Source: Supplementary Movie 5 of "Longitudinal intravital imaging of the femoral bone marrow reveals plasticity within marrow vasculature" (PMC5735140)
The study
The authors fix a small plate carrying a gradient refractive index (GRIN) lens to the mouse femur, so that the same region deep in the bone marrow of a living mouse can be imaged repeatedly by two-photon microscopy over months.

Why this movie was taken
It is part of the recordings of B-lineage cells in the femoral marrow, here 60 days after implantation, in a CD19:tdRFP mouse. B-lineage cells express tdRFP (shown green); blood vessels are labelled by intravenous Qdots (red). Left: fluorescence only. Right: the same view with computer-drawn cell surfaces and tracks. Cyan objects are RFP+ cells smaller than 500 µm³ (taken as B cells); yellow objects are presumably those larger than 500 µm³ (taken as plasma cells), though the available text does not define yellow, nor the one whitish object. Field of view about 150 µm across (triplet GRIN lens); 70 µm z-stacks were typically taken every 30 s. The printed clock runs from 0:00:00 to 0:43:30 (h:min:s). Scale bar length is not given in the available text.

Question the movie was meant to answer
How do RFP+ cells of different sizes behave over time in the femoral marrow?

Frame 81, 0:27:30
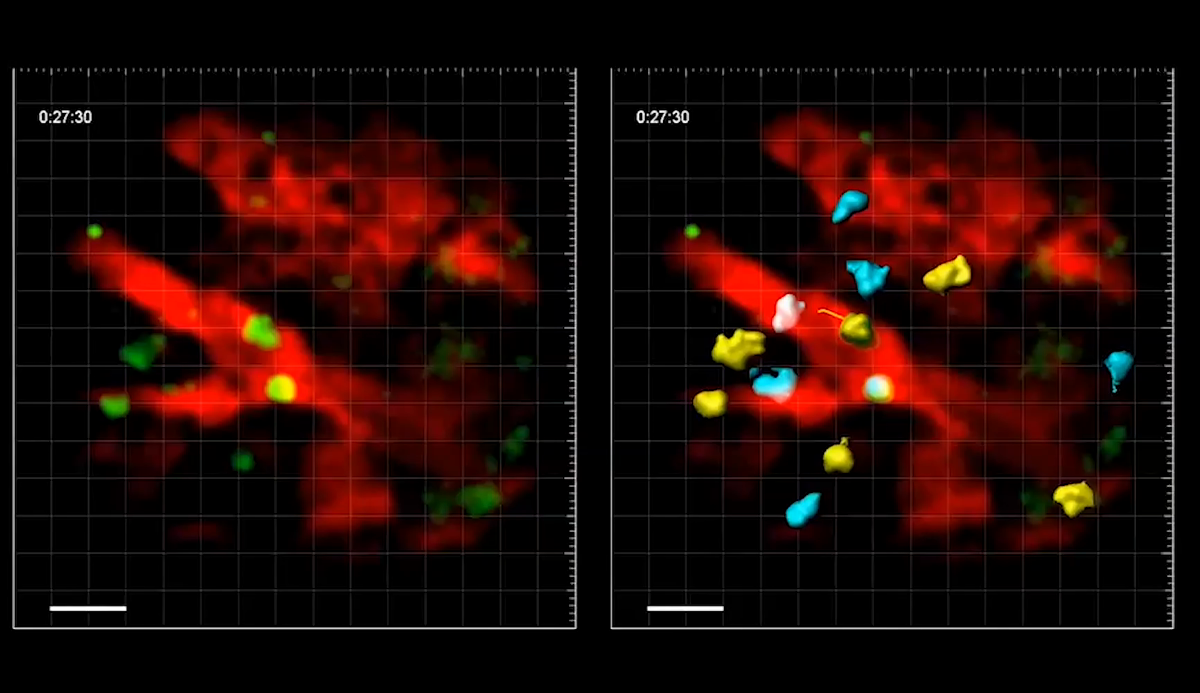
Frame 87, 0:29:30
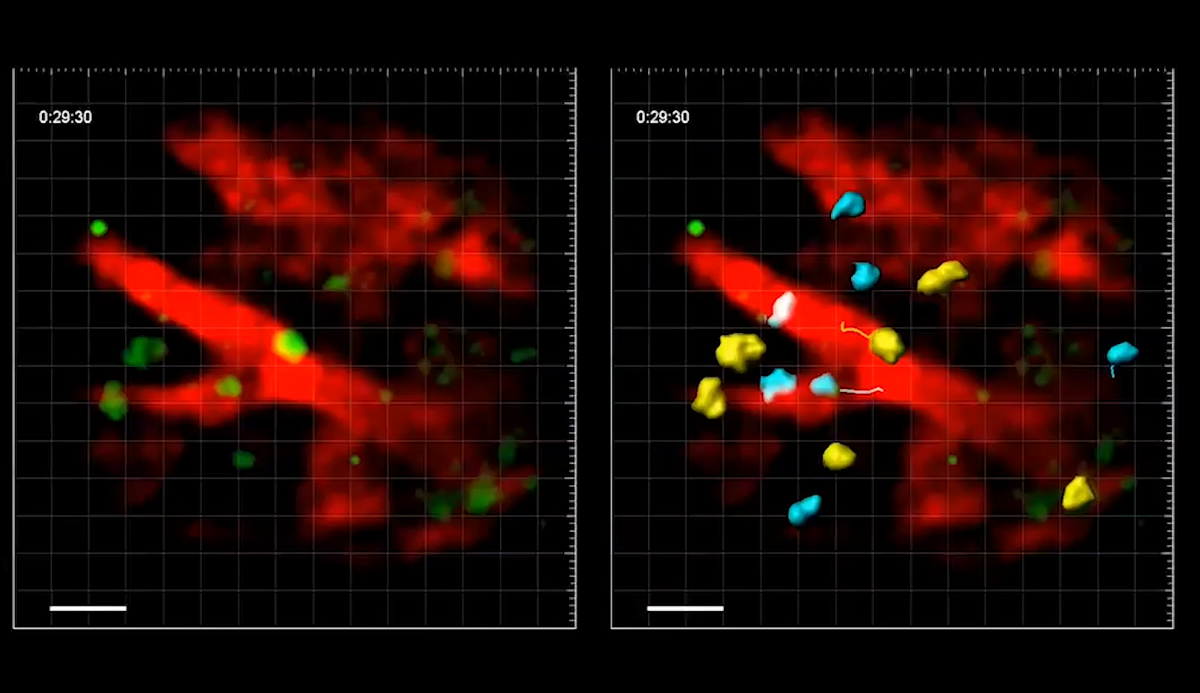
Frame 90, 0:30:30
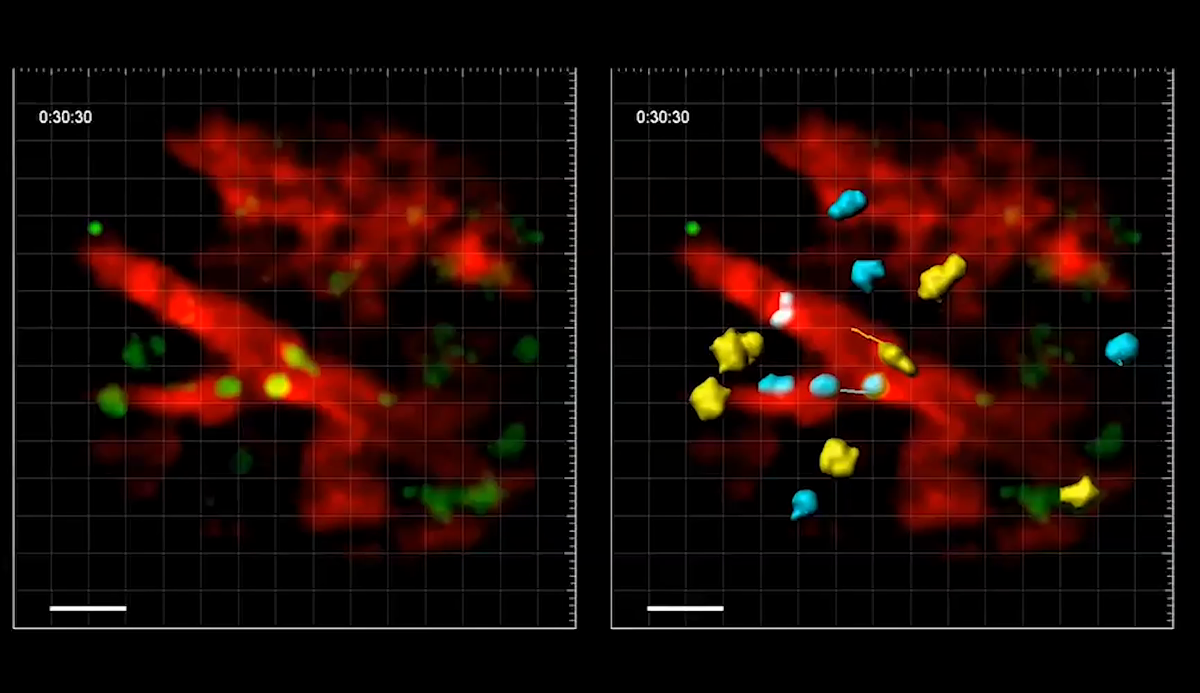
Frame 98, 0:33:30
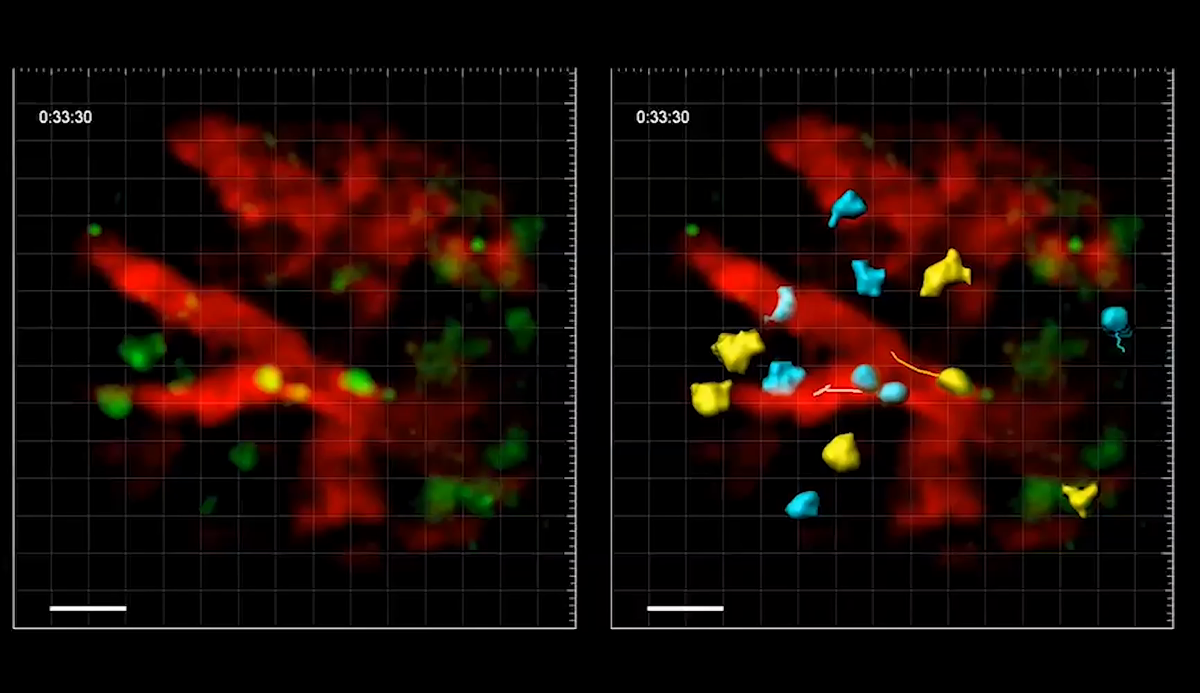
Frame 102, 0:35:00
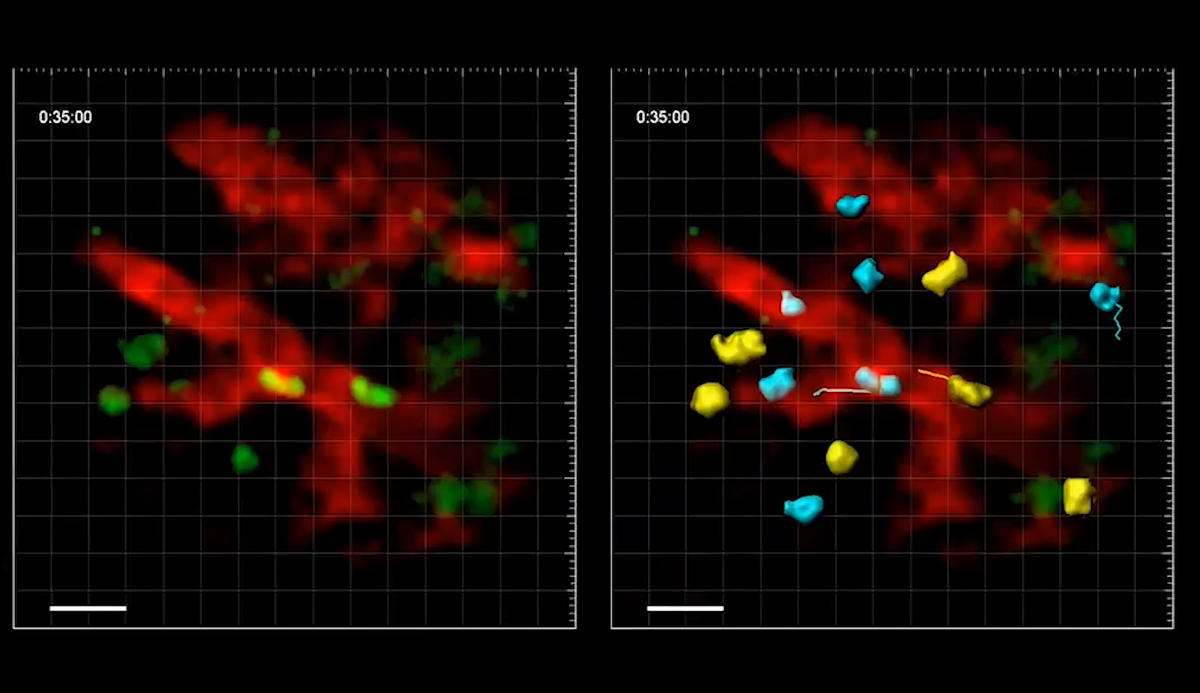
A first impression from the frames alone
Small RFP+ cells repeatedly stop at one vessel site, form a cluster of up to three, then separate. Seen: bright small-class cells appear suddenly at the branch at 27:00 and 30:30. A pair forms by 34:30, three bodies are drawn at 40:00, and they separate from 40:30, with several overlying round Qdot gaps. Separate bodies before and after argue against division or fusion. Inference: this stretch of wall may be a local arrest site where circulating B cells are caught and released, through an adhesive patch, disturbed flow, or contact between cells. No such site is apparent elsewhere in the field in these frames.

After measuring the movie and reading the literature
B-lineage cells gather briefly at a vessel fork
In one recording of a living mouse's thigh-bone marrow, two small B-lineage cells became visible abruptly at the same blood-vessel fork and a cluster of two, then probably three, bodies formed there and came apart within minutes; the paper's caption already says that such cells enter and leave through the bloodstream.

What could not be tested comes first: depth, blood flow and adhesion molecules. The movie is a projected view of stacks with 6 µm steps taken every 30 s, and no calls remained for further analysis.

One cluster is real, in one movie of one mouse. A bright small RFP+ cell is absent at 26:30 and visible at the vessel fork at 27:00; a second becomes visible at 30:30, 3.5 µm from that place. But only 2 of 3 clearly new bright starts on this vessel are at the fork. The third, at 41:00, is about 34 µm away in the left arm. Starts at 33:30 and 40:00 may be a returning cell and a cluster member.

'Stop at one site' is only partly right. The first cell moved 15-19 µm into the left arm and rested there; the authors' track takes it back to the second, though its identity at 32:30-33:30 is uncertain. The second cell stayed put at 6 of 6 time points while separate; after 34:30 the two are merged and cannot be followed apart. Merged area was 43-88 µm², then 113 µm² at 40:00, and three bodies are distinct at 41:00. One was in the left arm to 41:00, one is lost after 42:30, one stays in the notch.

Are they in the blood? The first cell coincides with Qdot dips at 5 of 7 times in the arm; the second cell or pair at only 4 of 19, shallow ones. Green visibility is also unsteady: the first cell nearly fades at 28:00, and at 41:30 a Qdot gap remains where a green body has vanished. Abrupt appearance is therefore not proof of arrival, nor loss proof of release. The notch itself was dark on and off from 3:30.

A special arrest site has weak support. Two random points fall as close with p=0.022, but the test was chosen afterwards and leaves out the distant start. No such start was seen before 27:00. Some green-free gaps near the fork could be other leukocytes; this is open. Movie 3 offers one parallel by eye; no other movie was measured.

The source caption already reports small cells entering and leaving by the bloodstream and a large cell moving to and fro. Fig. 4 pools motility and maps no site. Preferred endothelial sites with two-way crawling are known for cultured neutrophils. What is left is one fork, one pairing and its timing. Ordinary trafficking is most likely (55%); a special site about 10%. Cause and mechanism are untested.

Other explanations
1. Specialised local arrest site (adhesive patch or disturbed flow): about 10%. For: A and B first seen 3.5 µm apart; two random points in the Y vessel (1,539 µm²) are so close with p=0.022, three within 9.0 µm p=0.009. Against: tests post hoc; the third point touches the pair and is not independent; a third separate start lies 34 µm off; A left within two minutes; no such start before 27:00 (with 8:30-12:00 dim).
2. Cells entering from another depth, or from tissue into or along the vessel: about 20%. For: abrupt and unsteady visibility, projection, few dips on B. Against: dips on A in the arm.
3. Cell-cell contact holds the pair: about 10%. For: the pair lasts from about 34:30 to 40:00. Against: B was already still at 31:30-33:00, before the second body came back.
4. Division or fusion: about 3%. Separate histories for A and B argue against; the third body has no seen approach, so division of one is not excluded.
5. Rendering artefact for the bodies: about 2%; they are in the fluorescence-only panel.

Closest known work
PMC5735140 (source; passages and supplement opened): nearest. Same: these cells entering and leaving by bloodstream. Left over: description of one shared fork, one pairing and its dwell.
PMC10503216 (passages opened): neutrophils on cultured inflamed endothelium crawl with or against flow to exit hotspots, ICAM2-dependent. Same: preferred sites, two-way crawling. Differs: cell type, inflammation, in vitro, transmigration shown.
PMC11466647 (passages opened): three-photon plasma-cell motility in tibia; passages read contain no B-cell arrest site.
PMC2823786 (not opened; abstract opening): S1P/S1P1 in immature B-cell egress; no site tested in what was read.
From memory, unchecked: discrete homing regions in calvarial marrow vessels; intrasinusoidal retention of immature B cells.

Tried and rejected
Duplicates removed via 88 clock times; drift too small. At 9:00-11:00 the green display contour picked up background and grid, so dim frames were not used. Chance test gave p=0.022 and 0.009 but is post hoc and omits the start 34 µm away. Search for RFP-negative cells held at the fork: many gaps lie in the notch (231-243, 308-319), seen on and off from 3:30, so they are not counted as cells; green-free gaps off the notch at 38:30, 39:30, 42:30 (right of fork) and 41:30 (left arm) remain unexplained and could be RFP-negative cells. A link from the arm body to the resident cell was dropped because both were present at 41:00. Division rejected mainly from separate histories.

